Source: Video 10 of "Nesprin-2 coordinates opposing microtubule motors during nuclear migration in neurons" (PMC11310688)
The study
The authors use mouse cerebellar granule cells, neurons that migrate during development, to test how microtubule motors and the nuclear-envelope protein Nesprin-2 act on the nucleus.

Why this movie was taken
To follow the nucleus and a marked patch of microtubules in the same live cell. The cultured granule cell expresses mEos2-DCX, a microtubule label that changes from green to red fluorescence when hit by 405-nm light; SiR-DNA labels the nucleus. Per the paper, a spot in the proximal part of the leading process is photoconverted at 2 min. Green: unconverted mEos2-DCX; magenta: photoconverted mEos2-DCX; cyan: nucleus. Rows, judged from the frames: top, merge; middle, nucleus and photoconverted signal; bottom, green signal. The cell is probably wild type, but the caption does not state genotype. Laser-scanning confocal, one image per minute; printed clock 1 to 30 min. Scale bar 5 µm.

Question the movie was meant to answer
Do the marked microtubules stay in place or change position over time, and how does their position relate to that of the nucleus?

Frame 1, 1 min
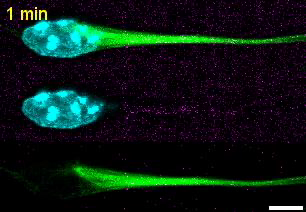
This granule cell is polarized and ready to migrate: its nucleus sits at the rear, and one leading process extends ahead of it, packed with microtubules. To advance, such a neuron must bring its nucleus, by far its largest cargo, into that narrow process. In other work, kinesin-1 and dynein, linked to the nuclear envelope through Nesprin-2, pull the nucleus along perinuclear microtubules, while actomyosin also contributes force. The microtubules could be a fixed track, or they could themselves slide and carry the nucleus with them. Marking one patch of the lattice will help separate these options, although DCX can unbind and rebind, so the mark could also fade or spread without any movement.

The mEos2-DCX signal is strongest in the proximal leading process and splays into a funnel over the front of the nucleus, mostly along one side, with only faint strands around the rest of it and behind. SiR-DNA shows an intact nucleus about 12 µm long and half as wide, with bright heterochromatin clumps typical of mouse cells. Its front narrows toward the process, which may reflect forward pull or simply confinement. No converted patch exists yet; the faint signal along the process is the pre-conversion baseline. One frame cannot show whether the nucleus is moving.

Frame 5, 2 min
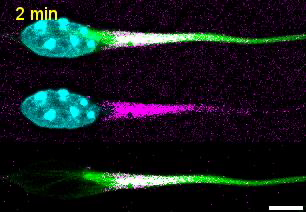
The 405-nm spot, aimed about 4 µm ahead of the nucleus, has now marked the microtubule array in the proximal leading process. Converted mEos2-DCX already fills roughly 10 µm of it, reaching farther toward the tip than toward the nucleus and fading gradually. That is much longer than the target, so stray light probably converted neighbouring DCX, and some converted molecules have spread: weak signal, absent a minute earlier, now also appears in the thin trailing process behind the nucleus. Part of the marked pool is therefore mobile, as expected from the rapid DCX exchange seen in COS cells (PMC5507856). The spread is no evidence of sliding; later motion must be judged from the patch's edges or peak. Much unconverted label remains within it, so conversion was partial.

The nucleus has not advanced: its rear is nearly stationary, and its tapered front is blunter. Meanwhile, the bright funnel reaches less far over the nucleus, and fine strands around the nucleus are clearer. Nuclear relaxation or rotation within its microtubule cage could explain this, but a focus shift is as likely, since the heterochromatin pattern also changed. About 2 µm separates the nucleus from the dense mark, the starting reference.

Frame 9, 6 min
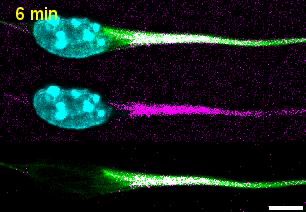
The nucleus has begun to move forward, and the marked microtubules ahead of it have moved too. Front and rear of the nucleus both advance nearly 2 µm, but not together: the front extends first, by 3 min, while the rear stays put, and the rear and chromocentres then follow in two steps, at 3-4 and 5-6 min. This suggests intermittent pulling on a deformable nucleus.

If the lattice were a fixed track, the nucleus would almost have reached the dense patch. Instead, the patch's rear edge moves about 2.5 µm ahead and the gap stays open, even slightly wider, filled by unconverted mEos2-DCX. The front edge extends farther, so the patch lengthens.

Converted DCX also brightens in the trailing process behind the nucleus, peaks at 3-4 min and then declines, so a mobile fraction does travel rearward past the nucleus. Diffusion and rebinding should carry signal both ways, which may explain some lengthening but not easily the receding rear edge. Forward microtubule sliding fits better, though this rearward loss could contribute. Without a fixed landmark, drift could add to absolute displacements, but not to the gap.

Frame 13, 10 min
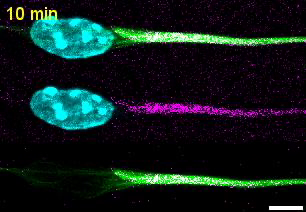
The nucleus has paused, while the microtubule array just ahead of it has probably kept shifting forward. Its front lunges almost 1 µm by 7 min as one side dents, then recoils by 8 min. By 10 min the chromocentres are almost where they began and the rear sits about 0.5 µm farther back, but the tip has become pointed toward the process. Brief pulling on an elastic nucleus, held back at the rear, would give this pattern.

Over the same minutes, the rear tip of the bright mEos2-DCX funnel withdraws steadily by about 1.5 µm, from overlapping the nucleus to almost level with its front. Thus, microtubules can apparently move without equal nuclear advance, suggesting loose coupling, although local DCX loss or microtubule disassembly could also explain this.

The converted patch agrees. Judged against its own declining brightness, its rear edge creeps forward by about 1 µm, close to the funnel's shift and more than the nucleus moves. Uniform bleaching would not produce this, though DCX exchange still could. The converted signal in the trailing process has meanwhile faded nearly away.

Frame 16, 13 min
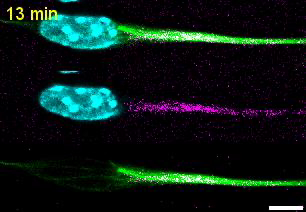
The nucleus makes another forward step, again after a period of strain. Through 12 min the rear and chromocentres barely move, while a fine point, at 12 min almost a nipple, sits at the nuclear front beside the tip of the dense microtubule funnel. By 13 min the point is gone, and the chromocentres and rear have jumped about 1 µm, more than the front contour. This fits local pulling that deforms the envelope before the body follows, but a push from behind could also drive the final step. The nucleus looks narrower as well, through squeezing, rolling or a focus change.

The funnel tip advances only about 0.3 µm during the jump, so this step looks more like movement relative to the microtubules than carriage by them, again suggesting loose coupling.

The converted patch settles little: its densest part lies farther forward at 13 min, but sparse signal still reaches back toward the nucleus and the distal end has faded, so bleaching or DCX exchange could shift its apparent peak.

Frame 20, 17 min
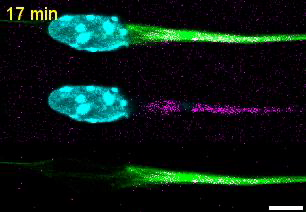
After another pause, the nucleus advances together with the microtubules at its front, so coupling looks tighter here than in the previous step. Its rear is nearly still until 15 min, then moves forward over two minutes, a net 1.2-1.5 µm, and the chromocentres shift similarly. The tip of the dense mEos2-DCX funnel lags at first, then jumps about 1 µm by 17 min. The funnel also fans across more of the nuclear front, where a small corner forms at 17 min, perhaps a local pulling site. Intermittent motor attachment could explain this changing coupling; so could a shared push from behind.

The converted patch's rear edge moves about 2 µm forward, slightly more than the nucleus, and its denser signal extends farther toward the tip. This favours sliding. A gap opens in the patch at 16 min and shifts about 1.5 µm forward by 17 min. A faint SiR-DNA body sits in it both times, so the gap probably follows a mobile organelle and is not a lattice landmark. Unconverted label stays as bright there as beside it, so the body has not simply pushed the whole bundle aside.

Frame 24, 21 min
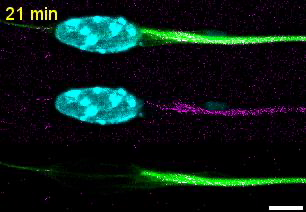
The nucleus and the microtubules ahead of it move forward together by 19 min, then the nucleus partly recoils. Its rear gains about 1.7 µm, slightly more than its front, so the nucleus shortens a little, which hints at a push from behind alongside any forward pull. By 20 min the rear slips back about 0.7 µm; by 21 min the front extends again while the rear stays put, lengthening the nucleus, as if it were pulled in front and restrained behind. The former corner gives way to a faint SiR-DNA spot, perhaps the tip of a fine nuclear protrusion.

The dense mEos2-DCX funnel tip and the converted patch's rear edge both gain roughly 2 µm, keeping unconverted label between nucleus and mark. This supports sliding with renewed coupling, though DCX exchange still weakens the estimate.

A SiR-DNA body, probably the one from the earlier gap, appears about 5 µm farther along by 18 min, and the gap has closed. It now lies beside the bundle and shuttles back and forth within about 2.5 µm without net advance, so it behaves like an organelle rather than part of the lattice.

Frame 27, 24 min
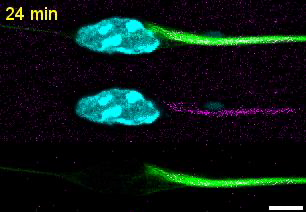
The nucleus makes its longest run so far, and this time it moves past the microtubules in front of it rather than with them. Both ends creep about 0.4 µm by 22 min; by 23 min the rear jumps about 1.8 µm, outpacing the front's 1.3 µm, and both continue to 24 min, a net gain of about 3 µm. The dense mEos2-DCX funnel tip gains only about 1 µm, so the nucleus now overlaps it by roughly 2 µm. This fits motors moving the nucleus along microtubules, although a push from behind could do the same.

The envelope is strained by 24 min: it flattens beside the funnel, a lobe extends forward on the other side, and the rear contour dents. The bundle bends more sharply there, perhaps because the nucleus wedges it aside.

The converted patch's sparse rear edge also advances only about 1 µm, so its gap from the nucleus narrows from about 2.5 to 1 µm. Funnel and mark therefore agree, and sliding alone cannot account for this step, though the patch is now sparse.

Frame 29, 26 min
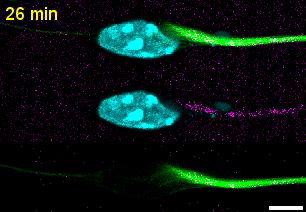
The nucleus keeps running at about 1.5 µm per minute, but now the microtubules ahead of it move with it again. Its rear gains about 3.3 µm and its front nearly 3 µm. The dense mEos2-DCX funnel tip advances roughly 2.5-3 µm, so its overlap with the nucleus is largely kept. The converted patch's rear edge moves about 2.5 µm, leaving its gap from the nucleus near 1 µm. After the previous step's slip along the lattice, this looks like renewed coupling with forward sliding. However, the strands converging behind the nucleus also advance, so whole-soma movement or a shared rear push could contribute. Stage drift is less likely, because the faint SiR-DNA body beside the process gains only about 1 µm.

The rear dent smooths out by 25 min, suggesting that strain has partly relaxed. The front still tapers to one side of the funnel, and dim SiR-DNA in the concave face against it suggests that part of the nucleus is slipping under or over the bundle, out of the focal plane.

A smaller SiR-DNA spot just ahead of the nucleus at 25 min is probably the one about 5 µm farther along at 26 min, a step compatible with organelle transport.

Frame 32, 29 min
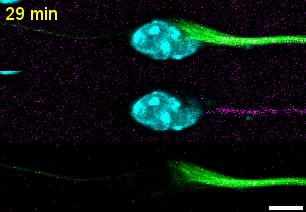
The nucleus is still running forward, but its front slows while its rear does not, so it looks compressed. Its rear keeps its pace, gaining about 4.9 µm in three minutes. The front slows from about 1.6 to 0.7 µm per minute, so the nucleus shortens from roughly 12 to 10 µm in the section. It does not widen, however, and dim SiR-DNA beside the funnel suggests that part of the front has left the focal plane. Rolling or tilting beneath the bundle, which the rearranged chromocentres also suggest, could therefore account for much of the shortening. If compression is real, a push from behind or motors gripping the envelope behind its front could cause it. Other work found neither F-actin enrichment nor pushing traction at the rear of granule cells (PMC7490296), so a rear actomyosin push is not the favoured cause.

The dense mEos2-DCX funnel tip gains only about 1.8 µm. The nucleus therefore slides deeper beneath the funnel, adding about 1.2 µm of overlap, and the funnel frays more widely over its front. Forward sliding of the lattice alone cannot carry the nucleus this far.

The converted patch's faint rear edge moves at least 3 µm, more than the funnel tip. So little signal remains that loss probably inflates this displacement.

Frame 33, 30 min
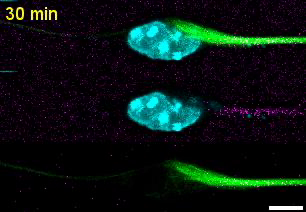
The nucleus stops its run and partly springs back. Its rear and two rear chromocentres slip back about 0.5 µm while its front holds, so it lengthens slightly, to nearly 11 µm. Release of elastic strain would explain this, with the front still held by motors or wedged at the process entrance; rolling back into the focal plane could look much the same.

The dense mEos2-DCX funnel tip also retreats by 0.5 µm or slightly more while the bend in the bundle barely moves, so the rear microtubules may recoil with the nucleus, or DCX may rebind there.

The converted patch's visible rear edge instead appears almost 2 µm farther forward. With no matching funnel movement, that is mostly signal loss, supporting the doubt raised at 29 min.

Overall, the microtubules appear to shift forward rather than form a fixed track. Yet the nucleus finishes 4-5 µm beneath the funnel, having been almost level with its tip at 21 min, so it also moved relative to them during its final run. Motors that grip the lattice only intermittently would explain both; a push from behind remains possible.

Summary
This granule cell moves its nucleus into the leading process in steps, while the microtubule array ahead also shifts forward. The nucleus advances about 15 µm in 30 min, slowly and intermittently until about 21 min, then at roughly 1.5 µm per minute. Early on its front often points or lunges before the rear follows (3, 7, 12 min), consistent with motors pulling on a deformable envelope, though this movie does not show the motors. In later steps the rear gains slightly more.

Coupling to the microtubules varies. By 10 min the dense mEos2-DCX funnel has withdrawn from the nucleus without equal nuclear advance. The two move together at 15–19 and 24–26 min, but the nucleus overtakes the funnel at 12–13, 21–24 and 26–29 min. It ends 4–5 µm under the funnel, close to the overlap at 1 min, so the net displacements are similar although the steps differ. At 26–29 min the rear outruns the front and the nucleus shortens in the section, partly recoiling at 30 min; tilting out of the focal plane probably contributes. Other work found no pushing traction at the rear of granule cells (PMC7490296), so a rear push is possible but not favoured.

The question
Largely answered: the marked microtubules most likely move forward. From 2 to 26 min the patch's rear edge, judged against its own brightness so that uniform dimming matters little, advances about 11 µm. The unmarked funnel gains about 13 µm and the nuclear front about 12 µm. The mark thus stays ahead of the nucleus, about 1 µm away at 26 min compared with about 2 µm at 2 min. Forward microtubule movement in the proximal leading process has been reported in other migrating neurons (reviewed in PMC7490296). The relation is not rigid: at 21–24 min funnel and mark both gain only about 1 µm while the nucleus gains about 3 µm. The main limit is DCX exchange, which is rapid in COS cells (PMC5507856) and partly visible here as converted signal in the trailing process at 2–7 min, so no firm sliding rate follows. Whole-soma movement is not excluded. Stage drift is unlikely, since a SiR-DNA body beside the process stays within about 3 µm from 18 to 30 min. Patch edges after 26 min are mostly signal loss.

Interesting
1. The nucleus shortens from about 12 to 10 µm, then lengthens to nearly 11 µm (26–30 min). It may store elastic strain, but it does not widen and its front dims beside the bundle, so confidence is low. Fast 3D imaging would separate compression from tilting; a myosin II reporter and local blebbistatin ahead of and behind the nucleus would test the force.

2. The thin microtubule strand behind the nucleus is nearly straight until 24 min, then bows, by over 1 µm at 28–30 min. A slack strand would make a poor rear tether, so the restraint suspected earlier may have been released as the nucleus ran. Confidence is low, since substrate adhesion could also bend it. Laser cutting it at different times and watching for nuclear recoil would test this.

3. Faint SiR-DNA bodies occupy the leading process. The larger one lies in the gap in the mark at 16–17 min, then hovers beside the bundle from 18 min; a smaller spot apparently runs about 5 µm from 25 to 26 min. They could be lysosomes holding dye, mitochondrial DNA or nuclear fragments. I am fairly sure they are mobile, but unsure of their identity. Lysosome, mitochondrial and histone markers would distinguish these.

